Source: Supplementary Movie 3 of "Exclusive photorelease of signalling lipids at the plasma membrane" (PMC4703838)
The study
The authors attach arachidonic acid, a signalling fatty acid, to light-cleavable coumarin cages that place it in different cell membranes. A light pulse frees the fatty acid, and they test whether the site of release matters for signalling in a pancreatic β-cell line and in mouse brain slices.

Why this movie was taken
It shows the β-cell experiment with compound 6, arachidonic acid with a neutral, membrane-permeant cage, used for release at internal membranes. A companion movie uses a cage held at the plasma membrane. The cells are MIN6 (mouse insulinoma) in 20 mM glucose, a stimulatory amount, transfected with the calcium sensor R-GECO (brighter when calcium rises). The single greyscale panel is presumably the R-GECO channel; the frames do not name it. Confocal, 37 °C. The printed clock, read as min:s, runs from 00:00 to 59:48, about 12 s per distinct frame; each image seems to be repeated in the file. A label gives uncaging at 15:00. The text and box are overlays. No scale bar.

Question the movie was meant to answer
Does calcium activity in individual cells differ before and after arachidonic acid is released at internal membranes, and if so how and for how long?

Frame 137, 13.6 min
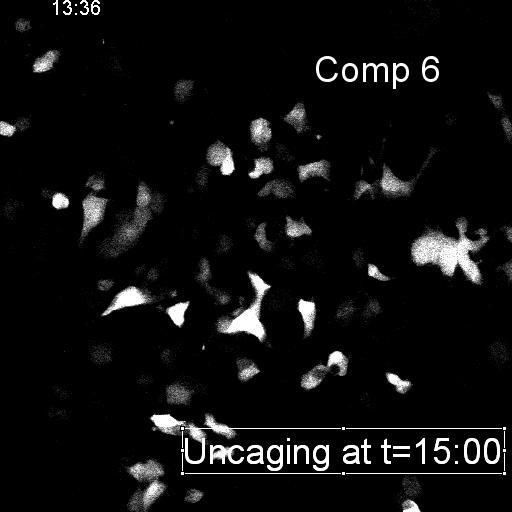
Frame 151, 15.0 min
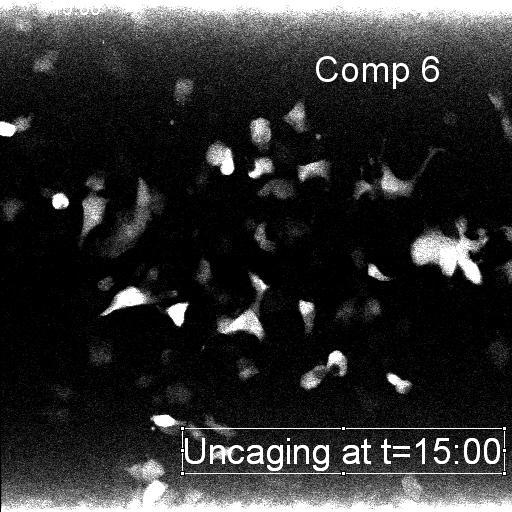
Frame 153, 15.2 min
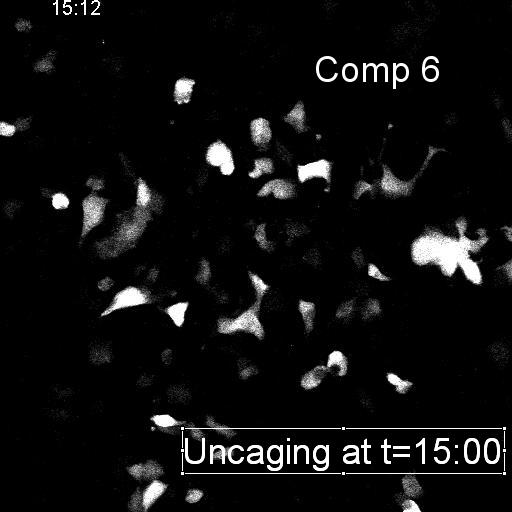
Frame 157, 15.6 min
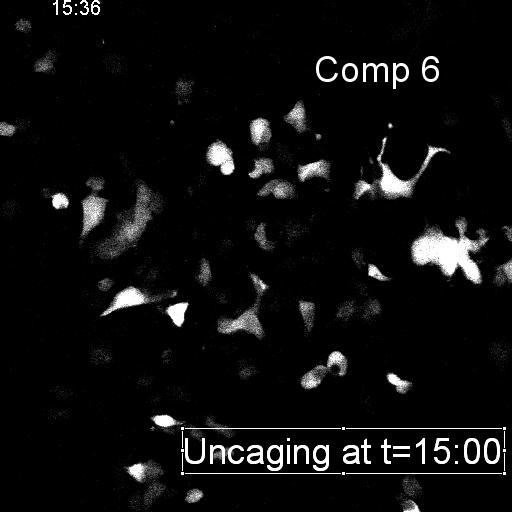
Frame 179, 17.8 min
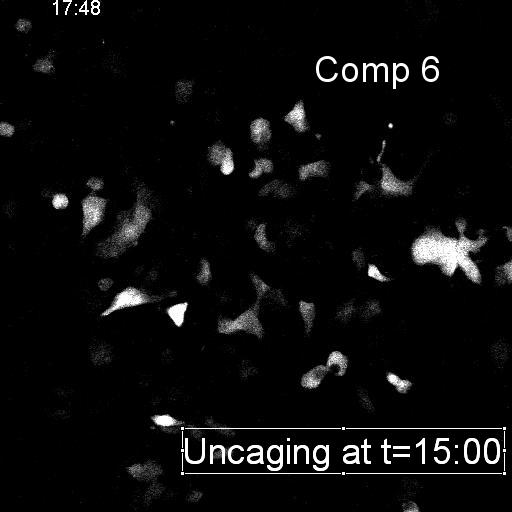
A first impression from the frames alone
Calcium appears at the far tip of a thin process first and reaches the cell body last. Frames: a dot at the process tip lights by 15:12 while the body is still at baseline. The shaft follows at about 15:18, its base at 15:24, and the body with its second process saturates by 15:30 to 15:36. Ordinary glucose-driven entry should raise calcium in the body at the same time or earlier. Inference: the trigger starts distally. A thin process has a high surface-to-volume ratio, may load more cage per unit cytosol, or may hold a local calcium store. An inward wave over about 18 s is slow enough for regenerative release or diffusion, and too slow for simple electrical spread.

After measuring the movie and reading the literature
One β-cell's calcium wave starts in its processes
In one insulin-secreting cell, a light pulse that frees a fatty acid was followed by calcium rising at the far ends of both of its processes and then, 6 to 15 seconds later, in the cell body; one of those processes afterwards broke into beads.

What cannot be settled comes first. There is one cell and one event, no volume marker, no light-only movie and 6-s sampling. The cause is therefore untested.

What can be seen is clear. After the pulse at 15:00, the tip of a thin process brightened at 15:12, when the shaft and body were still at baseline. The top of the shaft followed at 15:18, the lower shaft at 15:24 and the body at 15:30. The body lagged the tip by 14.5 s (12.5-15.8). The field did not drift, and saturation and clipping would work against this order. The step from shaft to body is the least certain: its interval just touches zero when noise is increased, and an earlier resampling with an inflated noise setting gave wider intervals. A dark gap separates the tip dot from the shaft, but the shaft keeps the order without it.

The first reader missed that the second process behaves the same way. Its end led its own middle by 4.6 s and the body by 5.6 s, although it had been drifting up slightly. So in this cell 2 of 2 processes led.

What followed is mixed evidence. The first tip stayed bright for 45 minutes, its shaft broke into beads, and two later calcium events began at or beside its base. That suggests a damaged process feeding calcium to the cell, and inward calcium waves from injured processes are well known in neurons. Yet the second process led without beading, and beading may be a result of the calcium rather than its cause. The cell's later silence is the paper's ordinary outcome for compound 6. I put damage at about 45% and distal signalling without damage at about 37%.

It did not repeat where I could test it. In the compound 5 movie, 0 of 2 cells with measurable processes were process-first; process and body crossed half-rise within 0.43 frame, so only lags near or above 6 s are excluded. Two further hints in the main movie were not counted, because cell ownership is unclear.

The paper's calcium figures and the supplement pages viewed show whole-cell traces, counts and classes only. It notes occasional initial transients after compound 6, without saying where in the cell they start. This is a well-measured single case of a known kind, in a cell type where my searches found no earlier report. Light-only controls and a volume marker would decide between the two main readings.

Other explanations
1. Distal-first signalling without damage, from high surface-to-volume ratio or local release (about 37%). For: both processes lead, one of them without breaking up. Against: 0 of 2 compound 5 cells show it, though that is release at another membrane; the first process did collapse.

2. Uniform entry that thin parts report sooner, no travelling wave (about 10%). For: 6-s sampling and display clipping. Against: sequence within one shaft over three frames, and within the second process from a wide end to a narrower middle.

3. Tip dot belongs to another cell (about 5%). For: constant gap. Against: it lies in line with the shaft; the shaft and second process show the order without it.

4. Focus, scan, photoactivation of the sensor or display artefact (about 3%). Against: drift at most 0.15 px; tip brightens 6-12 s after the pulse, not with it.

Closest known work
Nearest opened: PMC3264548, UV-laser cut of Drosophila sensory dendrites; calcium rises at the injury and reaches the cell body within 2 s. Same: inward calcium wave along a process. Differs: neuron, deliberate cut, faster.
PMC8706492 (opened): review of the retrograde calcium front after axon cutting. Same kind; differs in cell and trigger.
PMC8973397 (opened): calcium rise before fragmentation of cut sensory axons; hours, not seconds.
PMC6820554 (opened, keyword passages): GPR40 and store-operated entry in β-cells; no subcellular wave in the passages read.
PMC5848828 (opening only): photoswitchable GPR40 agonist.
From memory, not found by search: neurite-initiated IP3 calcium waves in neuroblastoma cells.
Left as new: process-to-body order in one MIN6 cell after fatty-acid uncaging, from two processes at once. Ten searches found no such report, which is weak evidence of absence.

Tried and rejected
My first report blamed the wide lag intervals of a check on the tip; a check shows the body noise setting caused them. It also implied that this body was unusually late. In fact three measured responders (near 325,165; 143,190; 215,150) rose by f152, but others were later: the cell near 500,270 at f156 and one near 296,115 at about f157-159, so lateness is not special.

Second examples sought: left neighbour's process blip peaks f155 and its body f156-157, but for one frame, with unclear ownership and beside this bright cell; not counted. Cell near 500,270: its left edge half-rises f154.3, its main part f156.1, but the picture shows a dim region overlapping a brighter one, perhaps two cells; not counted. In cell 143,190 the two ends differ by 0.4 frame. Two further compound 5 process regions had too little signal to time (rise to 5 grey levels).

Pre-pulse transients of this cell: nine found, process signal too dim to order. Dots lighting permanently: the tip stands out (142, next 35 in this movie; one of 50 in compound 5 was a larger region, not a checked dot).

